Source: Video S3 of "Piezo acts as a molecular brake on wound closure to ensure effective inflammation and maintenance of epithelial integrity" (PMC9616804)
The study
The authors use a laser to wound the ventral epidermis of living stage 15 Drosophila embryos, film the repair by confocal microscopy, and test what Piezo, a mechanosensitive channel involved in calcium influx, does in it.

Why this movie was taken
It compares epidermal calcium in two genotypes, control (left panel) and Piezo-/- knockout (right panel), both labelled in the frames. The epithelium is outlined in gray by Nrg (neuroglian, a septate junction component, GFP protein trap). The calcium reporter R-Geco, expressed in the epithelium, is shown with a fire colour scale; its signal reports calcium. The asterisk marks the wound site. Embryos were mounted ventral side up; Z-stacks 14 µm deep were taken every 5 s. The printed clock (min:s) runs from -00:05, before wounding, to 05:00. Scale bars 20 µm.

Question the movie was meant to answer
What is epidermal calcium like before and after a laser wound, where and when does it change, if at all, and do the two genotypes differ?

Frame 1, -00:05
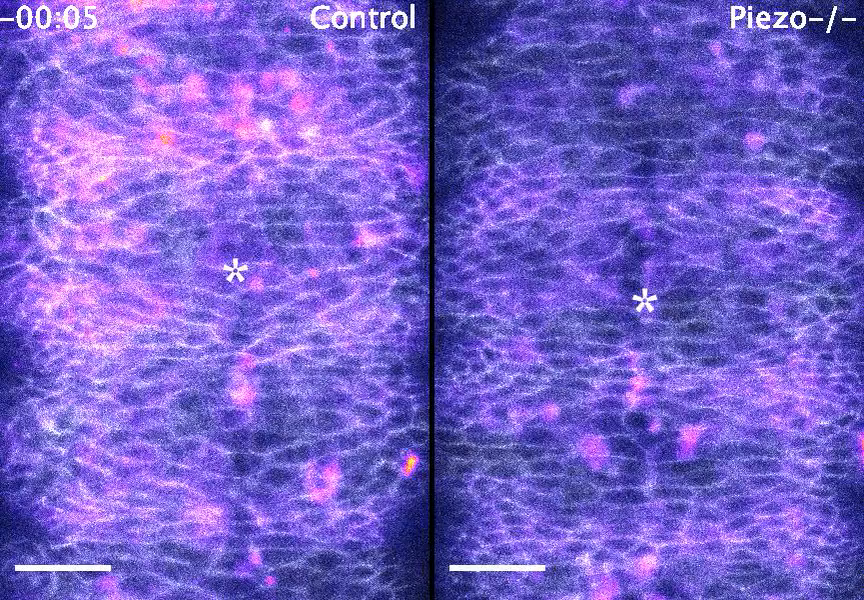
The ventral epidermis of the stage 15 embryo is a single sheet of epithelial cells, sealed near their lateral borders by septate junctions, which Neuroglian outlines. In both embryos the outlines form an unbroken mesh across the future wound site, with many cells stretched across the ventral midline axis, so the barrier is still intact.

Epithelial cells normally keep cytosolic calcium low by pumping it out and into the ER, leaving a steep gradient that any breach or open channel can exploit. In other epithelia, wounding raises calcium within seconds, through torn membranes, channels and store release, and this helps start actomyosin assembly and repair. Piezo opens under membrane tension, so the laser cut will test how much of any such rise depends on it.

Before injury, neither sheet shows a calcium focus at the asterisk. R-Geco is uneven, however: control has broad patches of higher signal, while the knockout is dimmer overall. That could mean Piezo supports resting calcium, but R-Geco is intensity-based, so reporter expression or mounting depth could contribute in this single pair. Scattered bright cells or clusters occur in both, some along the midline; they may be spontaneously active epidermal cells or hemocytes beneath, if these carry the reporter.

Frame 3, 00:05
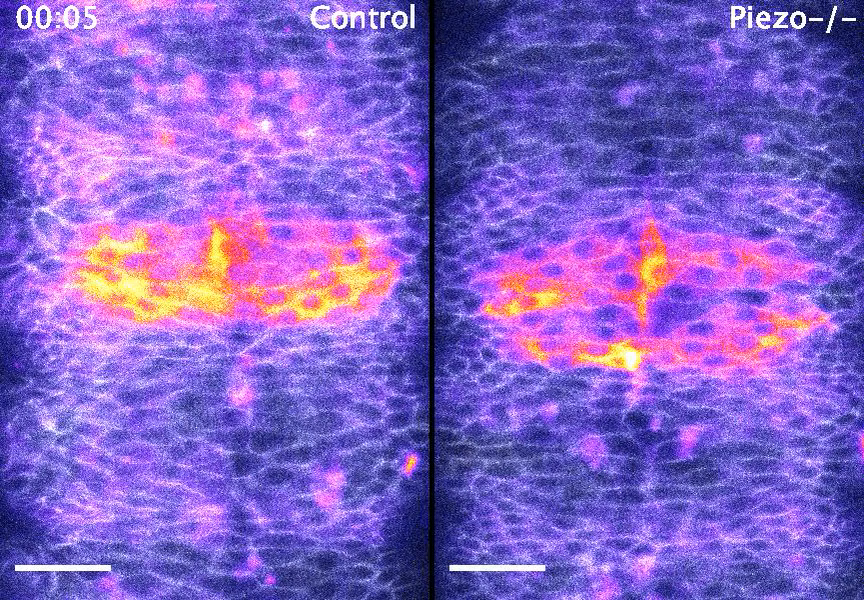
Wounding sets off a fast, multicellular calcium rise in both sheets, so Piezo is not needed to start it. R-Geco first rises along the midline at the wound (00:00), with a fainter rise already spread across about 60 µm of the control sheet. Five seconds later it fills a patch about 75 µm wide, many cells beyond the first responders, while cells outside, including the earlier bright clusters, barely change.

Torn membranes probably admit calcium first. The knockout front then covers nearly 30 µm on each side within 5 s, about 6 µm/s. In earlier work on this epidermis, a wound wave of about 7 µm/s needed the gap-junction protein Inx2 to spread, and its elliptical shape was put down to the elongated cells (PMC3629559). The patches here also reach less far along the midline axis (30 µm control, 37 µm knockout). Their abrupt edges would fit a signal that dies below a threshold. Dark ovals within responding cells are probably nuclei with little reporter.

Control cells reach higher absolute signal, but R-Geco rises roughly 3.5-fold over its own baseline in both patches. The amplitude gap in this pair therefore mostly follows the knockout's lower baseline, which could reflect resting calcium, reporter expression or depth.

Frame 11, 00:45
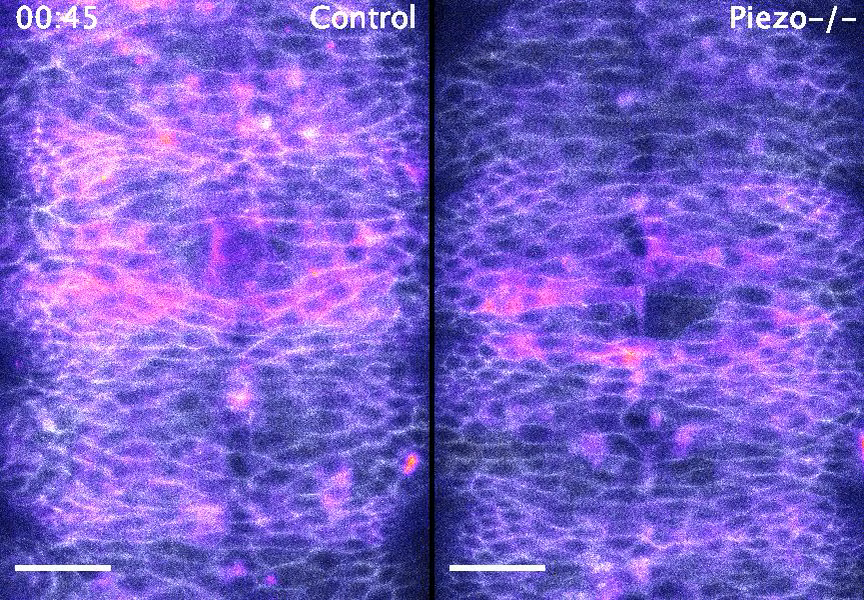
Both sheets are now clearing the calcium they released or admitted, so Piezo is not needed for recovery. The responding patch does not travel outward; it fades in place. Averaged over the patch, control loses half of its rise by about 00:20 and the knockout by about 00:25, and each keeps only about a fifth at 00:45. Recovery is uneven in both genotypes: a lateral cluster on one flank stays near its peak until about 00:20 in control and 00:25 in the knockout, when cells on the opposite flank have already fallen, and a spot at the knockout midline fades slowly too. This argues for a brief pulse of entry or release, after which PMCA and SERCA pumps probably win, at different rates in different cells.

Beside the knockout midline, an area already dim at 00:05 darkens into a sharp-edged gap that also loses Neuroglian. Ruptured cells have probably spilled their reporter, or the sheet is opening, so this darkness should not be read as low calcium; these cells were also among the dimmest before wounding. Control has only a hazier dim disc, so the injuries may not match exactly.

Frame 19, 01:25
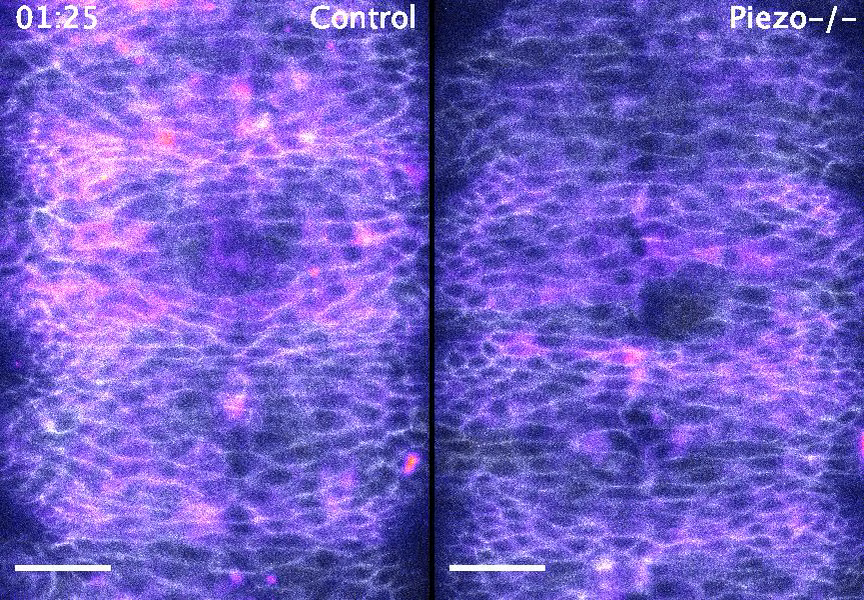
Calcium keeps falling toward rest in both sheets, now slowly, while the wounds become better defined. By 01:25 control keeps about 7% of its peak rise and the knockout about 10%. In the knockout, the lateral cluster loses its high R-Geco signal by about 01:00; a few cells at the midline beside the gap stay raised longer, yet lose about half of their remaining rise in these 40 s. Calcium clearance therefore continues without Piezo, and the stragglers probably still have leaky membranes or prolonged store release. A small group lateral to the knockout gap brightens again by about a tenth to a fifth after 01:05, perhaps a weak second release. Control loses its midline streak at the wound by about 01:10, while its flanks keep a modest signal, most of it present before wounding.

The control disc now reads clearly as the wound: its Neuroglian-poor area grows by about half, to roughly 20 µm across, and stretched neighbours curve around it. Those neighbours are not displaced outward, so continued marker loss from damaged cells explains this better than recoil. The knockout gap grows less and loses its straight midline edge. Neither wound is closing yet, and their different sizes limit any genotype comparison.

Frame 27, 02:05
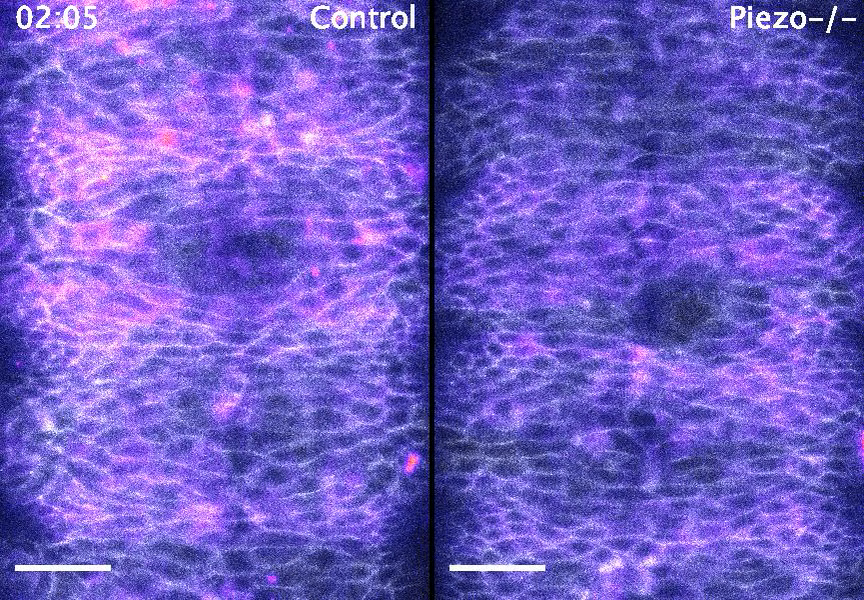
The knockout's last strongly responding cells are now returning toward rest, and neither sheet fires a second broad calcium rise. Beside the knockout wound, the lateral streak of R-Geco signal fades by about 01:50. The midline cells dim more gradually, leaving a modest elevation at 02:05. Slow pump-driven clearance as membranes reseal would fit, though some of these cells may simply be losing reporter. The small group lateral to the knockout gap reaches its weak second maximum at about 01:45 and starts to fade. From about 01:50, a few cells on one flank beside the control wound also begin a slow rise, so small local releases occur with or without Piezo. Most of the control flanks barely change, which fits this embryo's resting level or reporter expression.

The control wound stops widening noticeably but develops a darker R-Geco core, roughly 12 µm long, from about 01:40, inside the larger dim zone. The knockout gap likewise becomes a darker core within a less dark surround. The cores could be where ruptured cells have emptied or detached, and the surround damaged or deformed cells. Contraction cannot be judged without an actomyosin marker, and neither wound has clearly begun to close.

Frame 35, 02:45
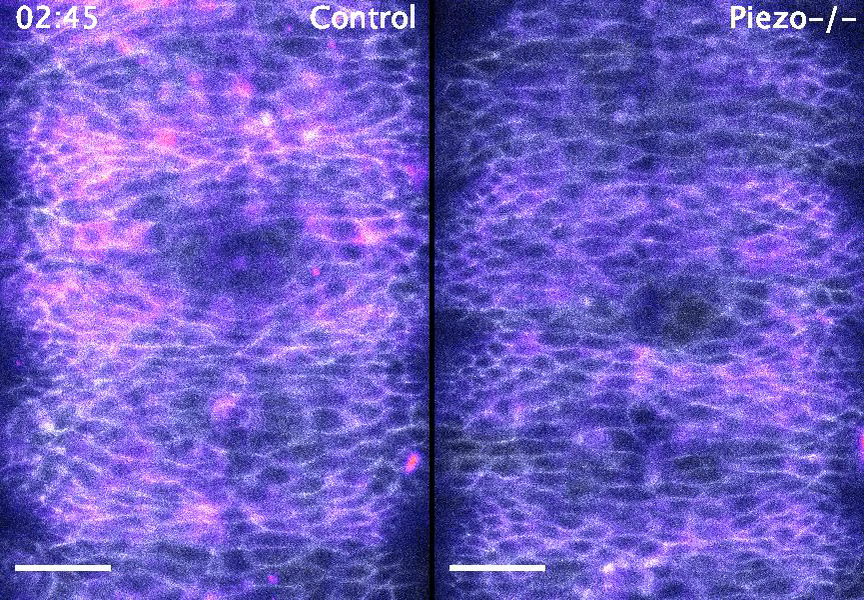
Most of both epidermal sheets now sits near a calcium steady state, with no broad second wave. In the knockout, the midline cells beside the wound dim a little further and almost blend with their neighbours, so even the slowest responders recover without Piezo. Control is not entirely quiet: the few flank cells beside its wound that began brightening before 02:05 rise by about another fifth and level off by 02:45. A slow local release or entry of calcium, perhaps in cells stretched or leaky at the margin, would explain this. The rest of the control flanks hold their R-Geco pattern, which fits resting level or reporter expression better than a continuing wound response.

The control wound keeps its dark R-Geco core, with a faint R-Geco spot persisting at its edge, perhaps a surviving cell fragment, a hemocyte or tissue beneath. Its Neuroglian-poor zone widens slightly, by about a tenth, so it is not yet drawing in. In companion movies of larger epidermal wounds, control and Piezo knockout wounds both widen for about three to four minutes before shrinking, so no closure is expected here yet. The knockout wound keeps nearly the same size.

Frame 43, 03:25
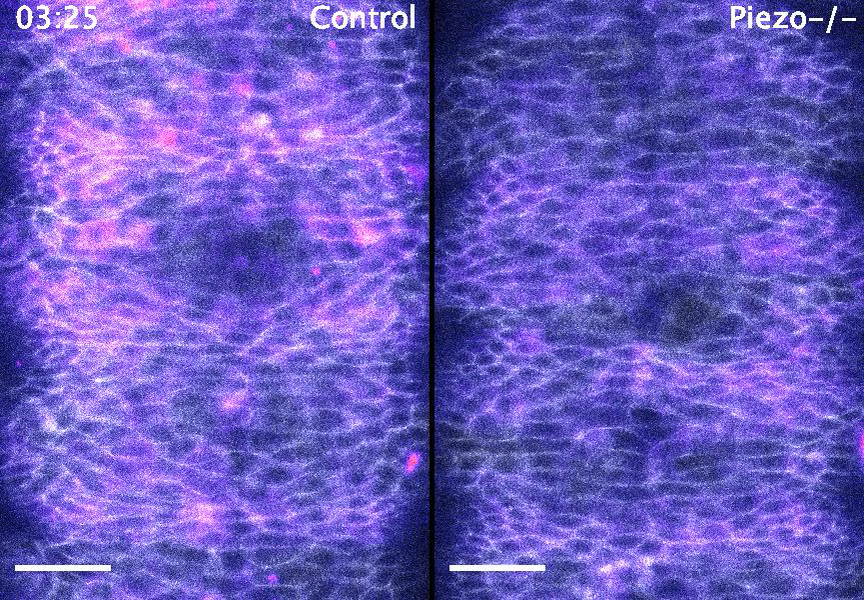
Control cells fire a second, weaker calcium pulse on one side of the wound. R-Geco rises from about 03:00 in a crescent of cells, roughly 22 by 25 µm, that hugs one flank of the wound; it peaks at 03:10 about 30% above its preceding level and is gone by 03:25. Neuroglian does not brighten with it, so the change is probably calcium rather than depth. The crescent includes the flank cells that had been brightening slowly, so they may have primed or started it; release from stores passed through gap junctions is likely. In other work on this epidermis, about 40% of responding cells oscillated during recovery (PMC3629559). The knockout shows no such pulse, but one event in one embryo cannot tie it to Piezo. The knockout midline cells beside the wound keep only a trace of elevation.

The control wound's Neuroglian-poor zone shrinks by about a tenth and neighbours shift inward by up to half a micron, perhaps the start of contraction. Within the knockout wound, one part lacks R-Geco but keeps a diffuse Neuroglian haze, while the midline side retains weak R-Geco, probably reflecting unequal reporter loss. This wound also lies level with a low-R-Geco stripe of cells, perhaps patterned expression, which weakens comparison of amplitude with control.

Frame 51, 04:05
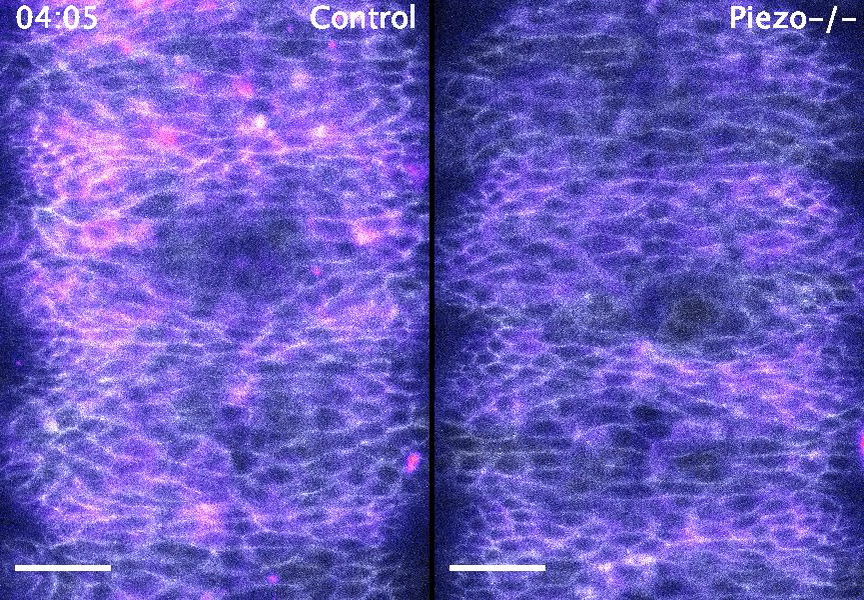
Both sheets return to a quiet phase after the control flank's second pulse, and no cell around either wound fires again. The control flank cells that had been slowly brightening next to the wound now lose that rise, falling back to about their level before it began, so this release was local and reversible. The rest of the control flanks mostly keep their R-Geco pattern, with a slight general dimming that bleaching would explain. In the knockout, the cells bordering the wound now differ little from the rest of the sheet.

The clearest structural change is in the knockout wound. Neuroglian outlines show more clearly around and inside the gap, some cell-sized, while its core, about 12 µm across, stays poor in R-Geco. The Neuroglian-poor area shrinks by about a tenth. Intact neighbours spreading in, damaged cells that lost reporter but kept junctions, or a small focus shift could each produce this. The control wound stays blurred, with its faint internal spot, and its Neuroglian-poor zone is at most slightly smaller. These small changes are too slight to show a difference in closure between genotypes.

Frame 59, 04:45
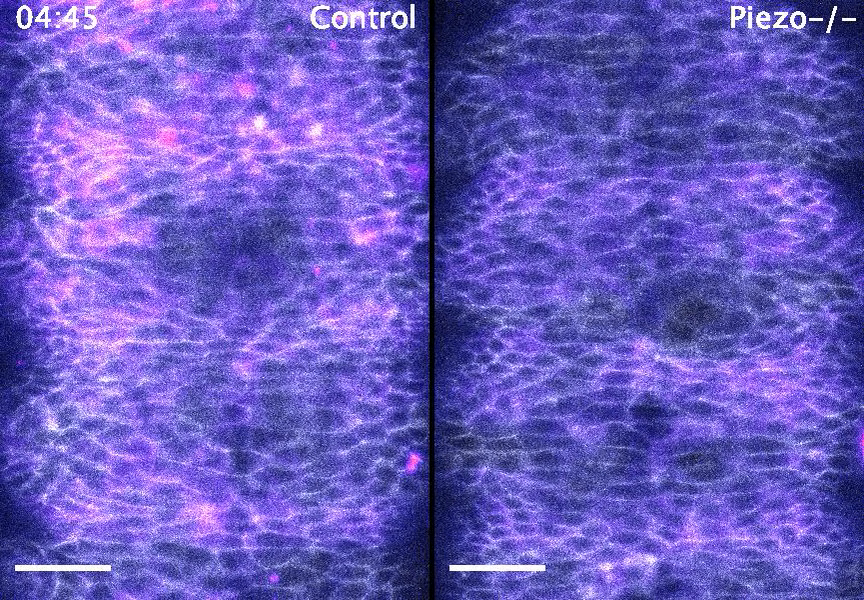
Both epidermal sheets stay calcium-quiet: no cell starts a clear transient, and the R-Geco pattern hardly changes in either genotype. Control flanks remain brighter than the knockout sheet, as before wounding, so this late difference should not be read as a longer wound response.

A single R-Geco-positive cell in control now moves along the midline toward the wound, covering about 6 µm in these 40 s, while the Neuroglian outlines around it stay put. An epithelial cell locked into the sheet by its junctions would not travel like this, so it is probably a hemocyte beneath the epidermis. In other work, the wound calcium flash activates DUOX, and the hydrogen peroxide it makes draws hemocytes in (PMC3629559). One cell's path could still be ordinary patrolling.

The control wound hardly changes size. In the knockout, the core is still poor in R-Geco, but Neuroglian signal keeps increasing in the midline part of the gap, and its Neuroglian-poor area shrinks by about another tenth. Neighbours may be starting to cover the gap, though they show little inward movement and focus could contribute. Any actomyosin assembly at the margins would be invisible with these markers.

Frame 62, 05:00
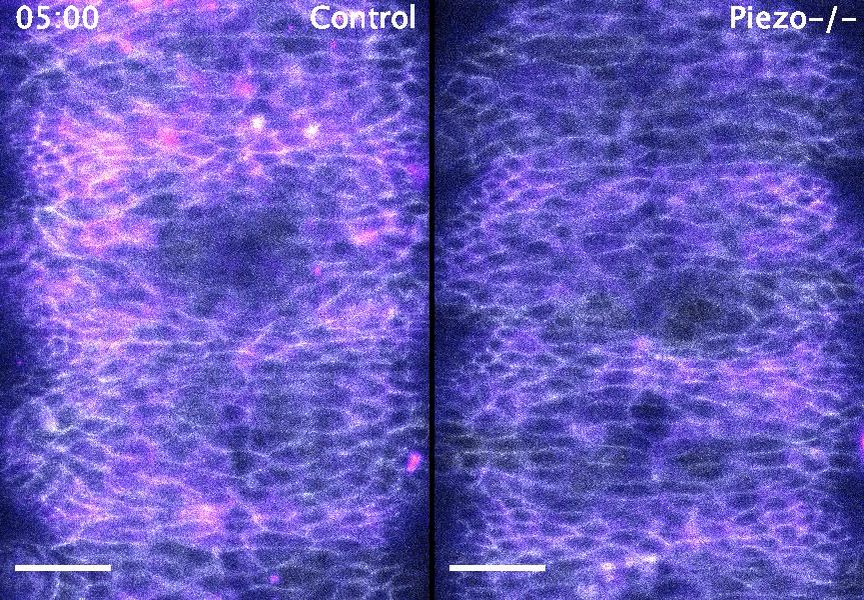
Neither epidermis visibly changes its calcium state in these last 15 s. No cell around either wound starts a new transient, and the R-Geco pattern persists in the control flanks and in the small, slightly raised midline cluster beside the knockout wound. The probable hemocyte in control advances about 2 µm further toward the wound. Neither margin moves measurably in so short a time; both wounds remain open at 05:00.

Over the whole movie, cells in both genotypes raised calcium within 5 s around the wound and cleared about 90% of the rise by 01:25, with lateral stragglers in both and slower midline cells in the knockout. The trigger, the multicellular spread and the clearance can therefore all work without Piezo. Control alone fired a second, weaker flank pulse at about 03:10. Control reached a higher absolute R-Geco signal, but was also brighter before injury, and the rise relative to baseline was about the same, roughly 3.5-fold, in both. Piezo may support resting calcium, but one pair with unmatched wounds and possibly unequal reporter expression cannot establish that; many embryos could. The knockout's Neuroglian-poor gap has shrunk by about 40% since its widest, which may be early covering or a change of focus.

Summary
The ventral epidermis is a sealed sheet whose cells keep cytosolic calcium low, so injury can produce a rapid signal. Before wounding (-00:05), neither genotype has an R-Geco focus at the target. Calcium rises along the midline at 00:00 and by 00:05 fills a patch about 75 µm wide, probably through torn membranes plus gap-junction spread and store release. It then fades in place: the rise is halved by about 00:20 in control and 00:25 in the knockout, and down to about 7% and 10% by 01:25. Both sheets recover unevenly, with a slower lateral cluster in each and slow midline cells in the knockout. PMCA and SERCA pumps probably drive this recovery. Small slow rises follow in a few flank cells of both sheets, and at about 03:00 to 03:20 control fires a second, weaker pulse in a crescent beside the wound. Meanwhile a sharp reporter-poor gap appears in the knockout by 00:45, and the control wound becomes a broad, blurred dim zone that widens until about 02:45. Both remain open at 05:00, so calcium recovers well before the tissue is repaired.

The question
The movie answers this partly. Timing and place are clear: no wound focus at -00:05, a rise at 00:00, a multicellular patch around the wound at 00:05, substantial decline by 00:45, and mostly quiet tissue later apart from the brief control flank pulse. Both genotypes respond, so Piezo is not required to start, spread or clear the signal. They do differ in absolute level: control is brighter at -00:05, at the peak and at 05:00. Relative to its own baseline, however, each patch rises about 3.5-fold. The visible difference in peak is therefore mostly a difference in baseline. That is consistent with Piezo supporting resting calcium, but does not prove it. Reporter expression, depth and wound size may differ, and this is one embryo of each genotype.

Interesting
1. Control cells on one flank of the wound fire again: a crescent about 22 by 25 µm rises 30% at about 03:10 and is gone by 03:25, after neighbours there had brightened slowly. I am confident of the event, since Neuroglian and the opposite flank do not change with it, but not of its cause or its absence in other knockouts. Recovery oscillations are known in this tissue (PMC3629559). Store-release inhibitors, innexin mutants and repeated matched wounds could test it.

2. The two genotypes share nearly the same relative rise and recovery time, although their absolute signals differ. This would fit a change in resting calcium, or simply less reporter or a deeper sheet in the knockout. I am fairly confident of the measurement in this pair only. A ratiometric reporter and many embryos would separate these.

3. Isolated R-Geco-positive cells behave unlike the sheet. In control, one slides about 8 µm along the midline toward the wound in the last minute while the junctions above it stay still, probably a hemocyte. In the knockout, a pair flanking the midline loses about half its excess signal within a minute, faster than the sheet bleaches. The movement is clear; the identity is a guess. A hemocyte marker and a calcium-insensitive reporter could settle it.

